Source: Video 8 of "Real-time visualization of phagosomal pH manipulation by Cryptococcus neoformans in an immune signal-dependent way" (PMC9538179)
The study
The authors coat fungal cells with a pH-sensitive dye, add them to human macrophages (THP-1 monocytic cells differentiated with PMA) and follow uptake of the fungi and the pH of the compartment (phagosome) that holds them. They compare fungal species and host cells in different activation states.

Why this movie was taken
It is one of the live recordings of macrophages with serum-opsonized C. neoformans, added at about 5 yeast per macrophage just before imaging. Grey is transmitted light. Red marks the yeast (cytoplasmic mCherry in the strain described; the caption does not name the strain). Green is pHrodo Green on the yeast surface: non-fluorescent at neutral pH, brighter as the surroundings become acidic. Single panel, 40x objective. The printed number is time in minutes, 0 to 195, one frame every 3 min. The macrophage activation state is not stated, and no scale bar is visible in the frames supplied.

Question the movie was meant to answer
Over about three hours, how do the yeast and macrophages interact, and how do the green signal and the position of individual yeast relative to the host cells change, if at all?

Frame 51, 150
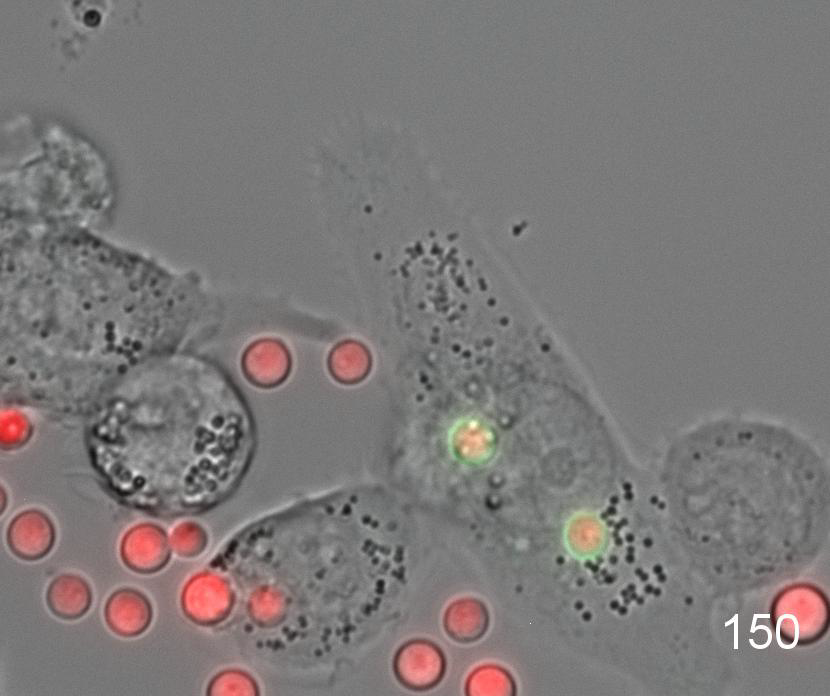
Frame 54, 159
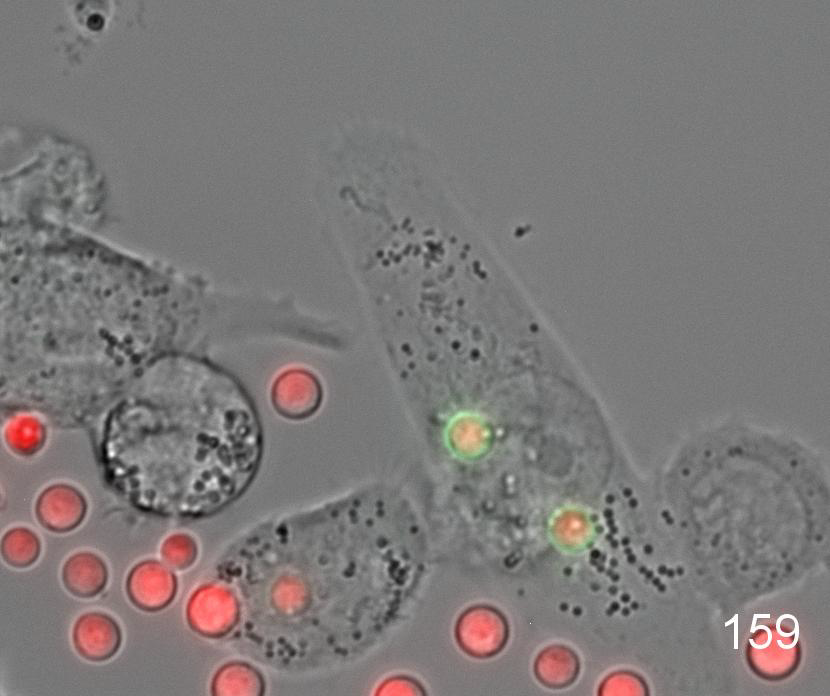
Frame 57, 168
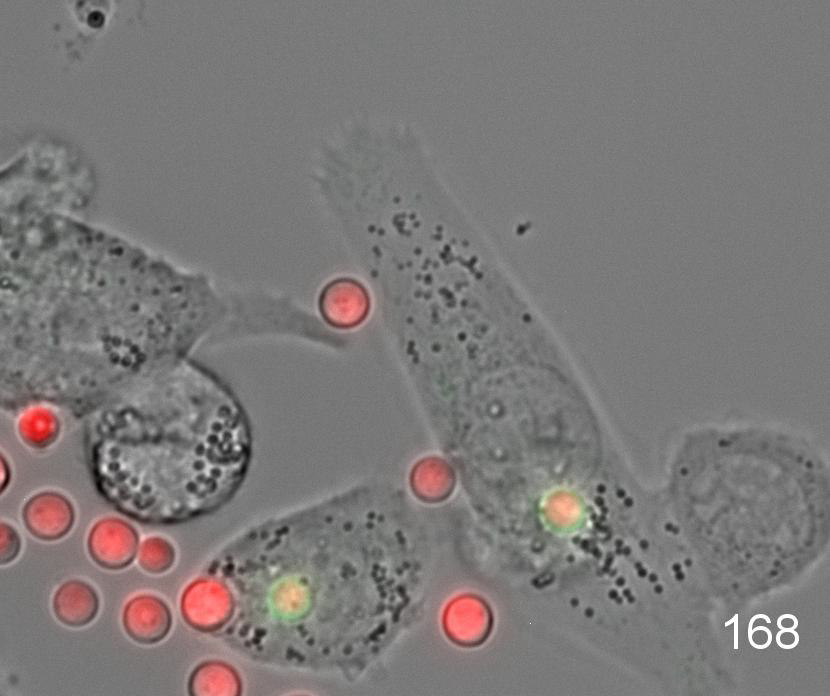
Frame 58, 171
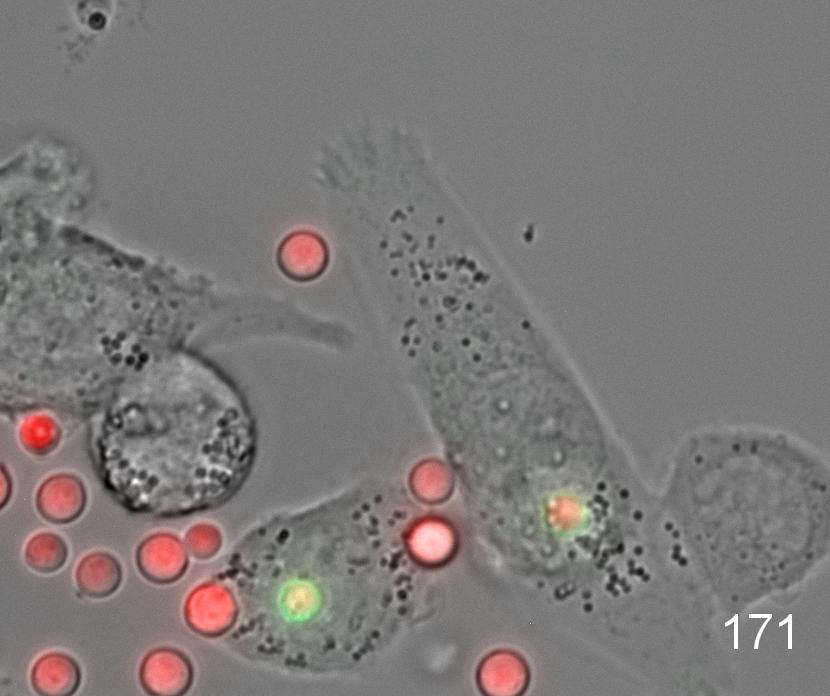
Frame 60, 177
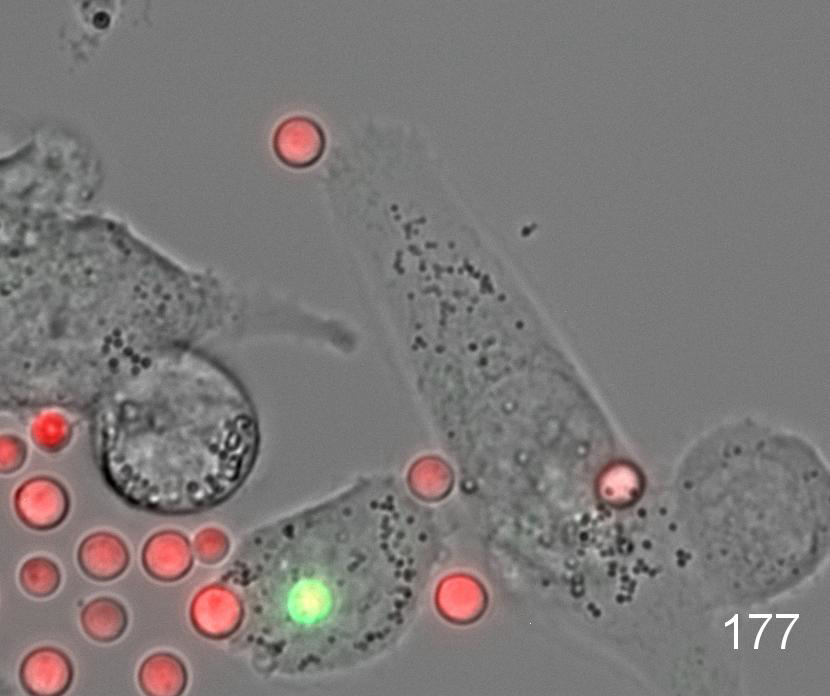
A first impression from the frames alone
Full loss of pHrodo and lifting out of focus occur within one 3 min interval, with no visible gradual de-acidification. Frames: both rims are bright in the last frame before loss, then absent in the next, when the yeast already has the thick dark rim of an object above the focal plane. The second is still over the cell at 174 min and only reaches the margin at 177 min. Inference: the compartment may open at the upper (dorsal) surface, neutralise at once, and the yeast then slides off sideways. A leak shortly before opening would look the same at this rate. It matters because whether phagosomes leak before expulsion is unsettled.

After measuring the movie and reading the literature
Yeast lose acid signal as macrophage expels them
In the only two expulsions filmed, both from one macrophage, each swallowed yeast kept a bright acid signal in the last picture before release and three minutes later had lost it and appeared above its former level, so the movie cannot say whether the compartment leaked first or simply opened.

What cannot be tested comes first: with one image every 3 min, no membrane marker and no z-stack, the movie cannot order pH rise, opening and lifting, nor prove where the yeast left.

A macrophage swallows yeast into a phagosome that normally turns acidic. Cryptococcus can later be expelled without killing the host, and whether the compartment leaks beforehand is debated. This movie holds two expulsions, both from one long macrophage.

In 2 of 2 events the acid signal vanishes and the yeast goes out of focus within the same interval. Yeast A had its highest green at 162 min (ring 40.5) and none at 165 min (1.2). Yeast B went from 29.1 at 171 min to 2.1 at 174 min. Summed green fell from 143k to 12k and from 110k to 23k, the latter close to an unexplained empty-site level of 19-20k. Each yeast then showed the bright centre and dark rim of an object above focus. Blurring by 20 px removes only 7% of summed green. A yeast matching A in red and size sits in focus beside the cell afterwards without green. Bleaching fails as a cause, since the two losses are 9 min apart and a yeast in the next cell brightens meanwhile.

'No gradual decline' holds for 1 of 2. B dims by 17-20% over 42 min, without accelerating before release. That dimming need not mean a leak: a retained yeast in Video 1 dims too. Video 3 shows that slow neutralisation is detectable: about three quarters lost over 80 min, never more than 18% per frame, with no exit. None of the four other movies opened shows an expulsion in the frames sampled.

Exit over the upper surface is likely for 1 of 2: B still lies over the cell 12 px from its old site, and only then reaches the margin. A is already at the edge when first seen outside. Opening as the cause of neutralisation is untested; a leak in the last 3 min fits equally, as the first reader said.

The source paper presents these events, saying the yeast are expelled immediately after losing fluorescence. I add a caution: neither event contains a frame of a dark yeast still inside at its original focus, so that order is not demonstrated. Figures 1, 2, 4 and S4 and both supplements do not plot it.

The wider finding is known. Johnston and May (PMC2920849) saw apical rise and exit within about two minutes, with sudden dextran loss at expulsion, and reported 95% of phagosomes permeabilised beforehand. What remains is modest: two phagosomes strongly acidic within 3 min of release.

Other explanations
1. Leak or permeabilisation in the last 3 min before opening, about 35-40% as exact order. For: PMC2920849 reports 95% of phagosomes permeabilised before expulsion; the source caption puts loss first. Against: no dark yeast still inside in 0 of 2 events, but that is weak at this frame rate.
2. Leak many minutes ahead. Not supported for A (still rising). B's 17-20% dimming over 42 min is real and goes against a strict reading of the title. It is not specific to expulsion: in Video 1 a retained S. cerevisiae dims from a smoothed peak of 85 (frame 40) to 62 (frame 58) without leaving, although focus or shape may contribute. Cause untested: bleaching, dye loss or mild pH rise. Same-type measurement finds slow loss in Video 3 (259k to 68k over about 80 min, largest single fall 18%).
3. Focus artefact: rejected by blur test and by A in focus without green.
4. Bleaching or gain change for the abrupt loss: rejected; A and B drop 9 min apart, B stays bright while A drops, and a yeast in the neighbouring cell brightens from 20.5 to 63.5 (165-177 min).
5. Identity swap with a drifting yeast: under 5%; no other yeast of that size was within about 160 px of A at 162 min, and red and size agree before and after, though not uniquely.
6. Host lysis: not supported; cell intact to 195 min.

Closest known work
Nearest: PMC2920849 (opened; Johnston and May 2010). Cryptococcus rises to the apical surface and exits within about 2 min in confocal z-stacks; dextran is lost suddenly, completely and simultaneously with expulsion, read as phagosome-plasma membrane fusion; 95% of phagosomes permeabilised beforehand. Same: abrupt content loss and upward exit. Differs: dextran not pH, other host cells, finer timing.
PMC9538179 (opened; source): same two events, loss then exit, not quantified.
What is left as new: a pH-based measurement in 2 events showing strong acidity within 3 min of exit, and that the stated order is not resolved by the frames.
PMC5900056 (opened): Dictyostelium constitutive exocytosis follows V-ATPase removal and neutralisation, distinct from vomocytosis.
PMC6021110 (opened): urease raises phagolysosomal pH and NLE frequency; population level.
PMC9302974 (opened): phagosomal pH distributions and exit timing; population level.
PMC11050866 (opened): pHrodo and vomocytosis at 5 min intervals; no linked trace found in passages read.
PMC6935858 (opened): review repeating Johnston and May.

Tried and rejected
Rejected: defocus (blur test), green saturation around A and B (none at the times checked), global bleaching or gain change, identity swap.
Weak or adverse results: B dims 17-20% before release; ring signal alone is focus-sensitive (halves under heavy blur), so the summed signal carries the argument; summed green at B's empty site stays at 19-20k, unexplained, so baseline is not zero; Video 2 as bleaching control is clipped at 255 in green (smaller yeast about 160-184k, frames 42-60); Video 1's retained yeast also dims; matching of A by red and size is consistent but not unique. No scale bar, so distances are in pixels.

